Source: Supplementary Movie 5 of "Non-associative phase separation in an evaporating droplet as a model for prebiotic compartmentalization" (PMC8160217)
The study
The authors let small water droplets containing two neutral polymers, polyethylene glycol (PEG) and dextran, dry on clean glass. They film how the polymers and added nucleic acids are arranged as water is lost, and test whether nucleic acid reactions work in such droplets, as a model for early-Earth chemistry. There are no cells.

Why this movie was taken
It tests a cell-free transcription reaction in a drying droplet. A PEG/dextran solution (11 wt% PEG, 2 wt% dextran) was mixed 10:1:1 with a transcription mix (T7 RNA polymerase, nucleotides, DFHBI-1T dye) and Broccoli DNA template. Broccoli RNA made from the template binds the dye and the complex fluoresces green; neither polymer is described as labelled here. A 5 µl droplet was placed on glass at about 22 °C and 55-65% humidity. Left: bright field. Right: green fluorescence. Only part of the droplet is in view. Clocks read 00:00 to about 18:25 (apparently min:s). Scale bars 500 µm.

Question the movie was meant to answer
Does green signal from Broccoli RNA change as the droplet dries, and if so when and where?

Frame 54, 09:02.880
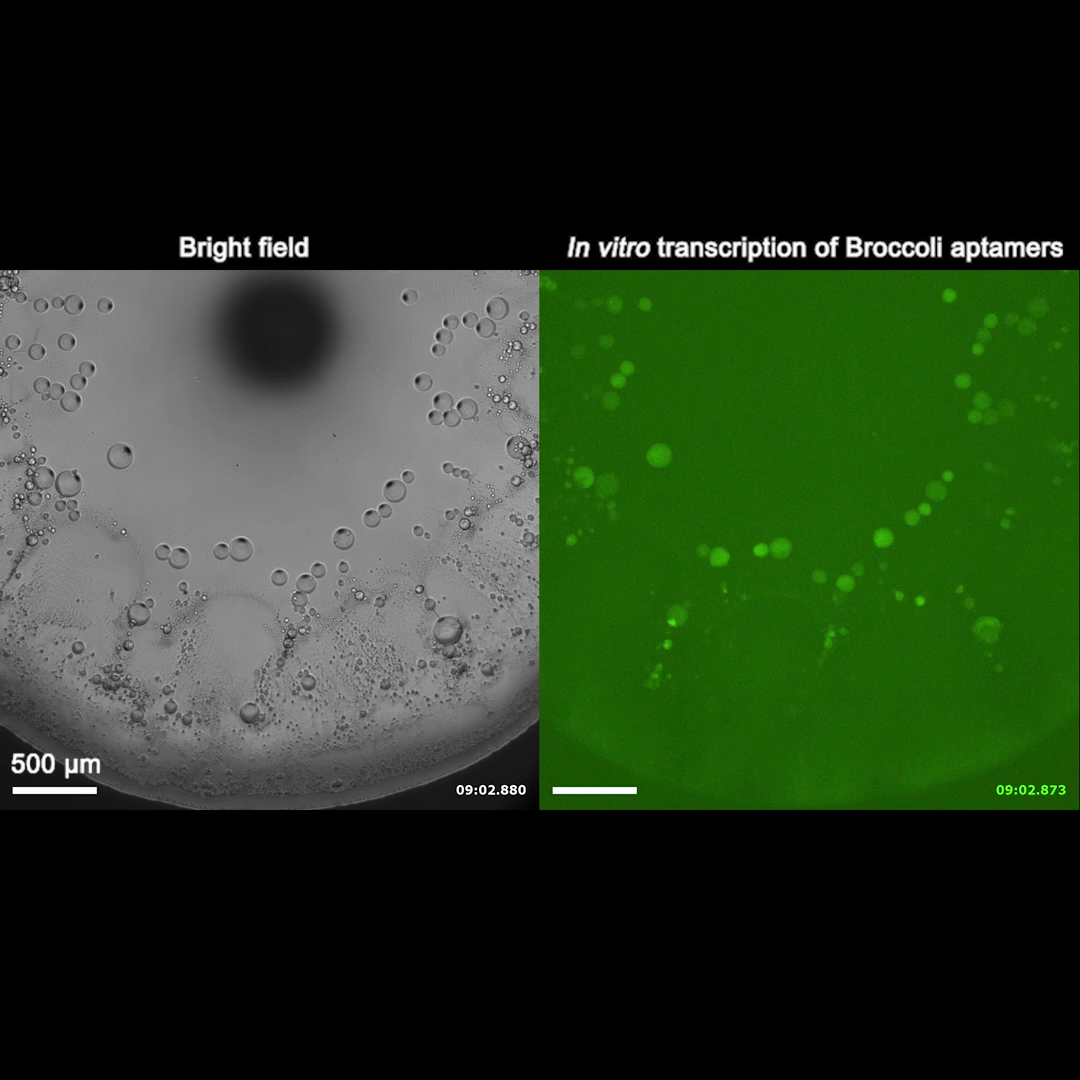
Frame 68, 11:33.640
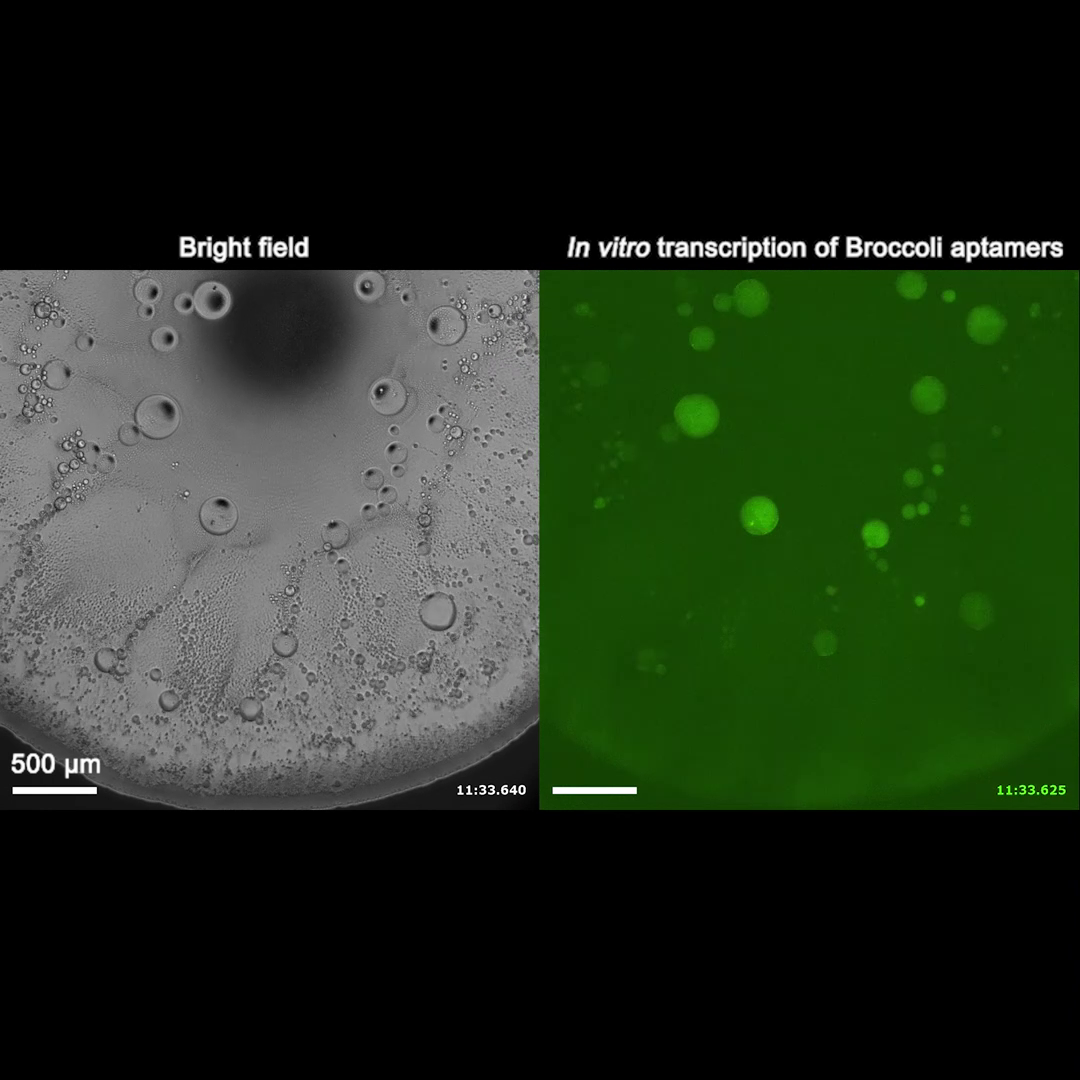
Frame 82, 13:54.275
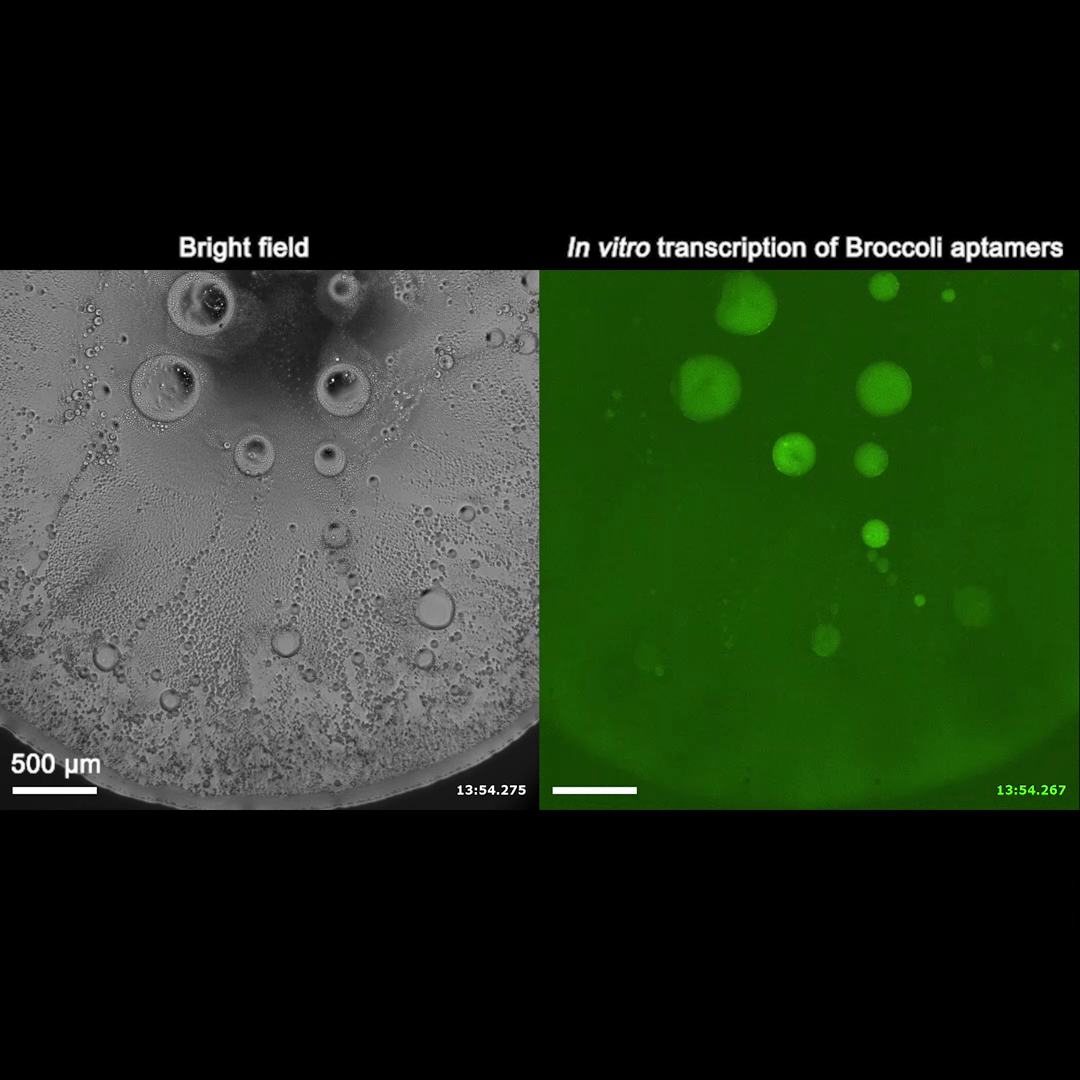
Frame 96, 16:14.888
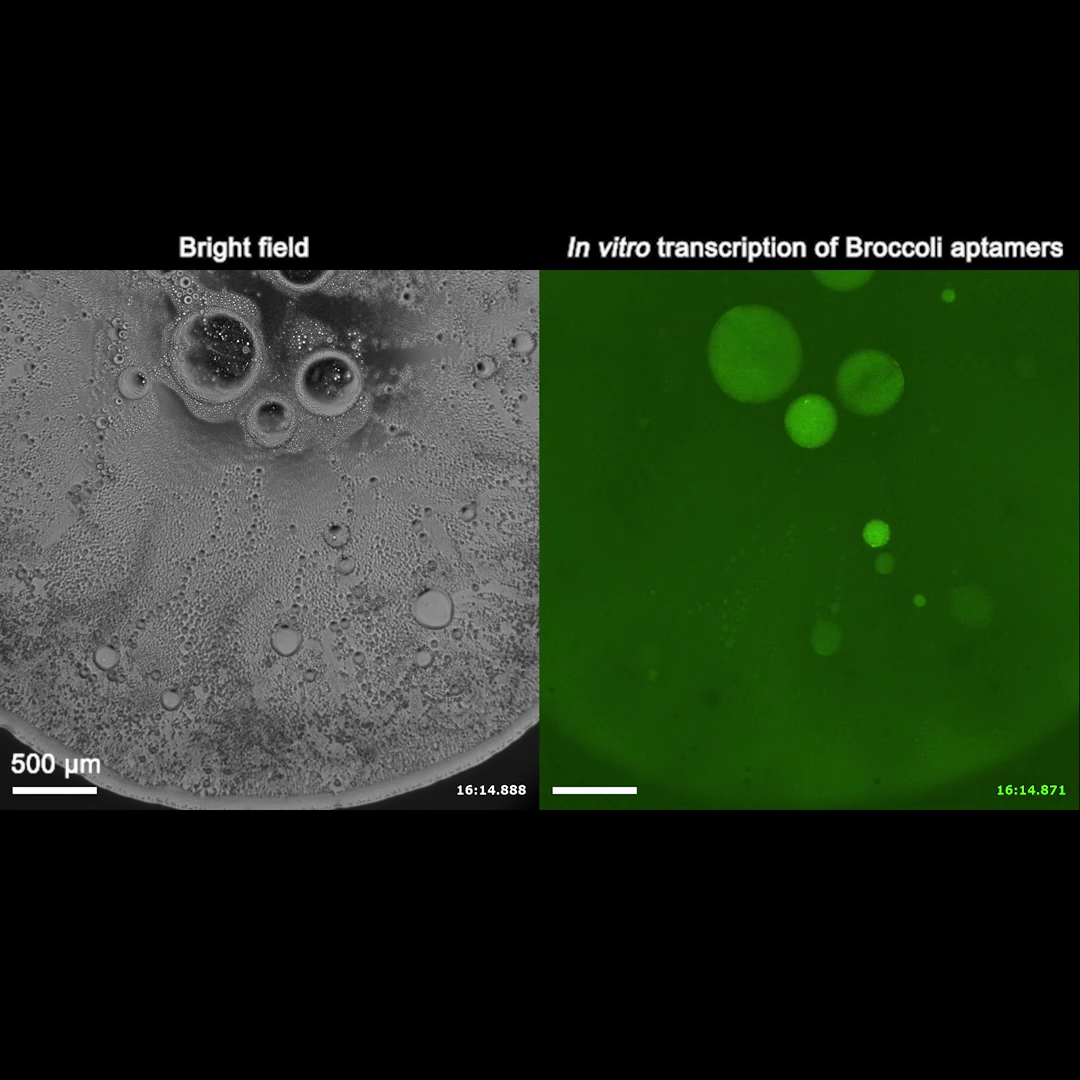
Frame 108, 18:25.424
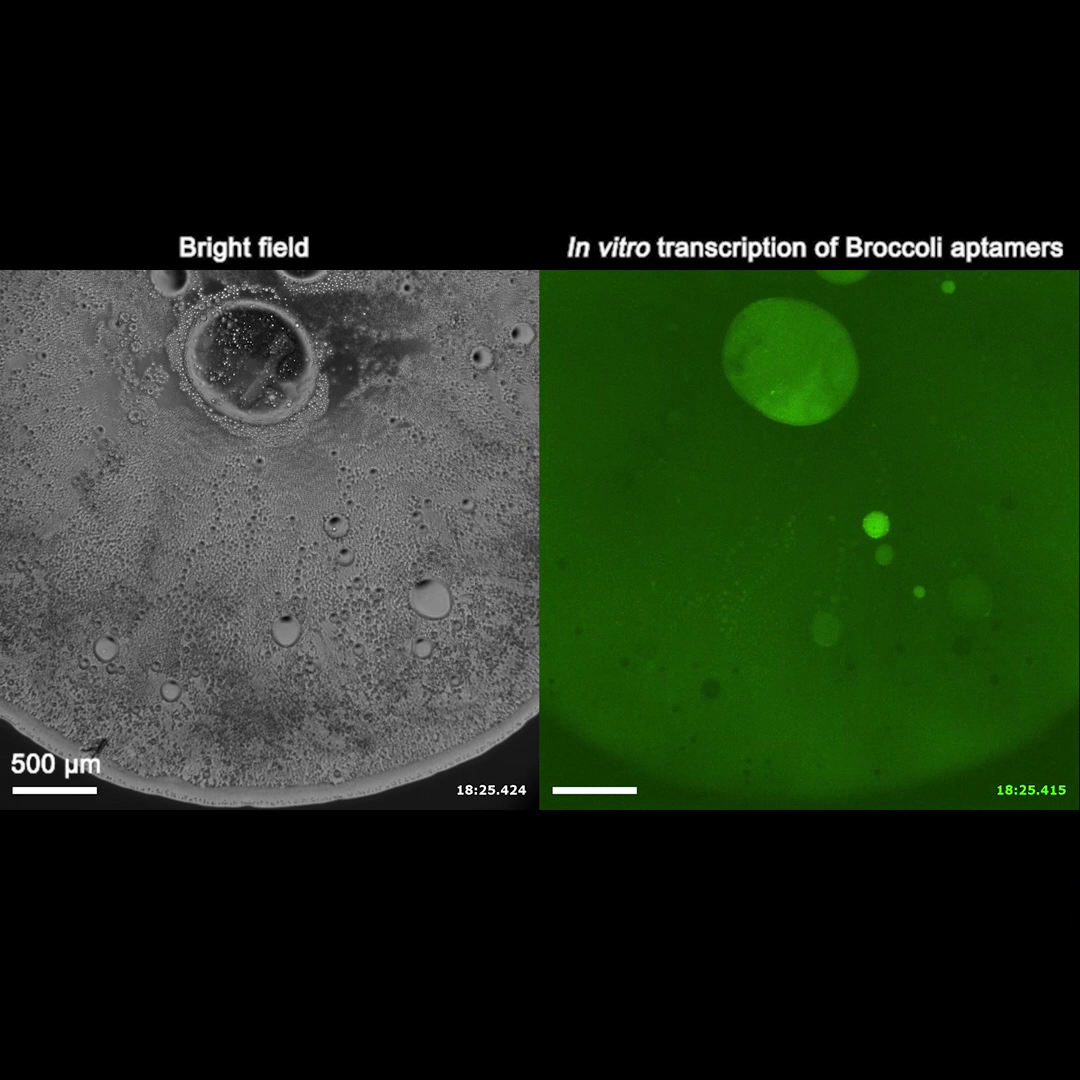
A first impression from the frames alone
Marginal drops lose green contrast while liquid around them gains it, as if partitioning weakens or reverses near the rim. The large pale drop on one side of the margin is a clear fluorescent disc around 09:53-10:23 but is barely above its surroundings by 13:34 and stays faint, although it remains large and nearly fixed. Other marginal drops also fade. Outside the drops, signal rises late from about 15% to nearly 40% above bare glass (notes), and several marginal drops end up dark. Over the same period the isolated drop nearer the centre gains about 40%. Lamp changes or uniform bleaching cannot give opposite trends in one field. Inference: at high polymer and salt, RNA or dye may leave some dextran-rich drops; the drops may take in signal-poor liquid; a further phase may form; or free dye may brighten in the PEG-rich liquid while drop signal stays level. Partitioning that reverses with drying would mean drops collect nucleic acid only for part of the cycle. It is not certain that any single drop crosses from bright to dark.

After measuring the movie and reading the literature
Surrounding glow swallows drops near a drying edge
In one drying PEG/dextran droplet, all four bright drops followed near its edge lost green contrast and one of the four ended slightly darker than its surroundings, in the large ones mostly because the liquid around them brightened; whether any RNA left the drops is untested.

First, what is missing: there is no dye-only droplet, no covalently labelled RNA in the same droplet and no raw fixed-exposure data, so cause is untested.

When a PEG/dextran droplet dries, dextran-rich drops form at the edge; most move inward, but some are stranded as the film thins. The first reader saw stranded drops lose green contrast while surrounding liquid brightened, and suspected that partitioning weakens or reverses.

The observation holds in this one movie. Contrast against the local ring fell in 4 of 4 initially bright marginal drops followed. The large pale drop went from 26 to 11 units, against a local spread of 1-2. The reader was unsure that any drop crosses from bright to dark. One of four does, by a small margin: the left drop goes from +10 at frame 72 to 0 at 102 and -4 at 108, and bright field shows the drop throughout. The two strikingly dark drops were never clearly bright.

The interpretation needs narrowing. In the three larger fading drops, signal over bare glass changes little after frame 72 (+2%, +23%, -10%), while their rings rise 1.7- to 2.8-fold, more steeply toward the rim. So their late loss is chiefly a brighter outside. Some results point the other way. The small bright drop lost contrast with almost no ring rise. The pale drop lost signal early, as it widened, and its integrated excess ended 38% down. The isolated inner drop rose 38%; if that is gain drift, the marginal drops did lose signal.

Other movies bear on cause only indirectly. FAM-labelled drops look bright at the margin to the end of Movie 6, by eye. Cy5-DNA drops are present and bright late at the rim in Movie 3, though they were picked for brightness. In Movie 4, with ready-made Broccoli RNA, rim spots show no green, with a display clipped to zero. Supplementary Figure 10 shows the same mismatch between template and green. The Broccoli-dye signal may be missing at the rim while nucleic acid is there.

The paper does not report the fade. It says there is no clear fluorescence increase outside the compartments and that partitioning strengthens with drying; the end of this movie is at odds with the first statement. The nearest known result is in drying coacervates, where RNA inside stays constant, RNA outside rises and the partition coefficient falls. This is a new case of a known kind, useful chiefly as a caution: green contrast near the rim of this droplet is not a direct measure of RNA content.

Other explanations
1. RNA leaves the drops at high salt and polymer (0.15). For: falling ratio, C crossing zero, A's integrated excess down 38%; RNA partition weakens in drying coacervates. Against: no late fall over glass in A or C, subject to the gain doubt.
2. Broccoli-dye light is lost or never made in rim drops while nucleic acid stays (0.15, may coexist). For: Movie 4 has 100-127 detected rim spots per frame with mean green 0.0-1.1 against inner 164-202; SI Fig. 10 shows Cy5 template but no green at the rim. Against: Movie 4's green floor is clipped to zero, the detector was not checked spot by spot, SI Fig. 10 shows the two dyes at different time points, apparently separate runs; and it explains low signal better than a late fade.
3. Gain drift, flattening, scattering or overlap as main cause (0.13). For: gain varies, A widens, bright field becomes grainy. Against: flattening shrinks but does not reverse contrast; gain does not change its sign.
4. Uniform bleaching alone: not compatible with I and the rings rising within the same frames, barring gain drift; 0.02.

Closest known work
PMC7592044 (opened) is nearest: in dehydrating complex coacervates, labelled U15 RNA inside stays constant, exterior RNA rises and the partition coefficient falls from over 30,000 to about 1,000. Same: level inside, rising outside, falling ratio. Different: charged coacervates, bulk steps, covalent label. Left as new: the same apparent pattern in single stranded drops of neutral PEG/dextran with a dye-binding reporter, its rim gradient, and 1 of 4 drops passing zero; one movie only.
PMC8954583 (opened, passages): drying dextran-PEG droplets, dextran ring and changing wettability; no nucleic acid partitioning in the passages read.
PMC8160217 (opened): source; claims rising partition.
PMC10847435, PMC10729303 and PMC8016939: search listings only. No listing in five searches reported this fade.

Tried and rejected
Blob counts did not separate early from late in Movie 5 (dark 20, 16, 14, 13, 13, 16) although late dark drops are visible, so they, and Movie 6's counts (bright 71 to 57, dark 33 to 24), carry no weight. Automatic tracking in Movie 4 jumped between neighbours and caught the clock; discarded. Movie 3 rim spots (52-84 per frame, mean Cy5 72-85) were picked by their Cy5 brightness, so they show that bright rim drops exist late, not that none faded. Flicker cannot be fully undone.

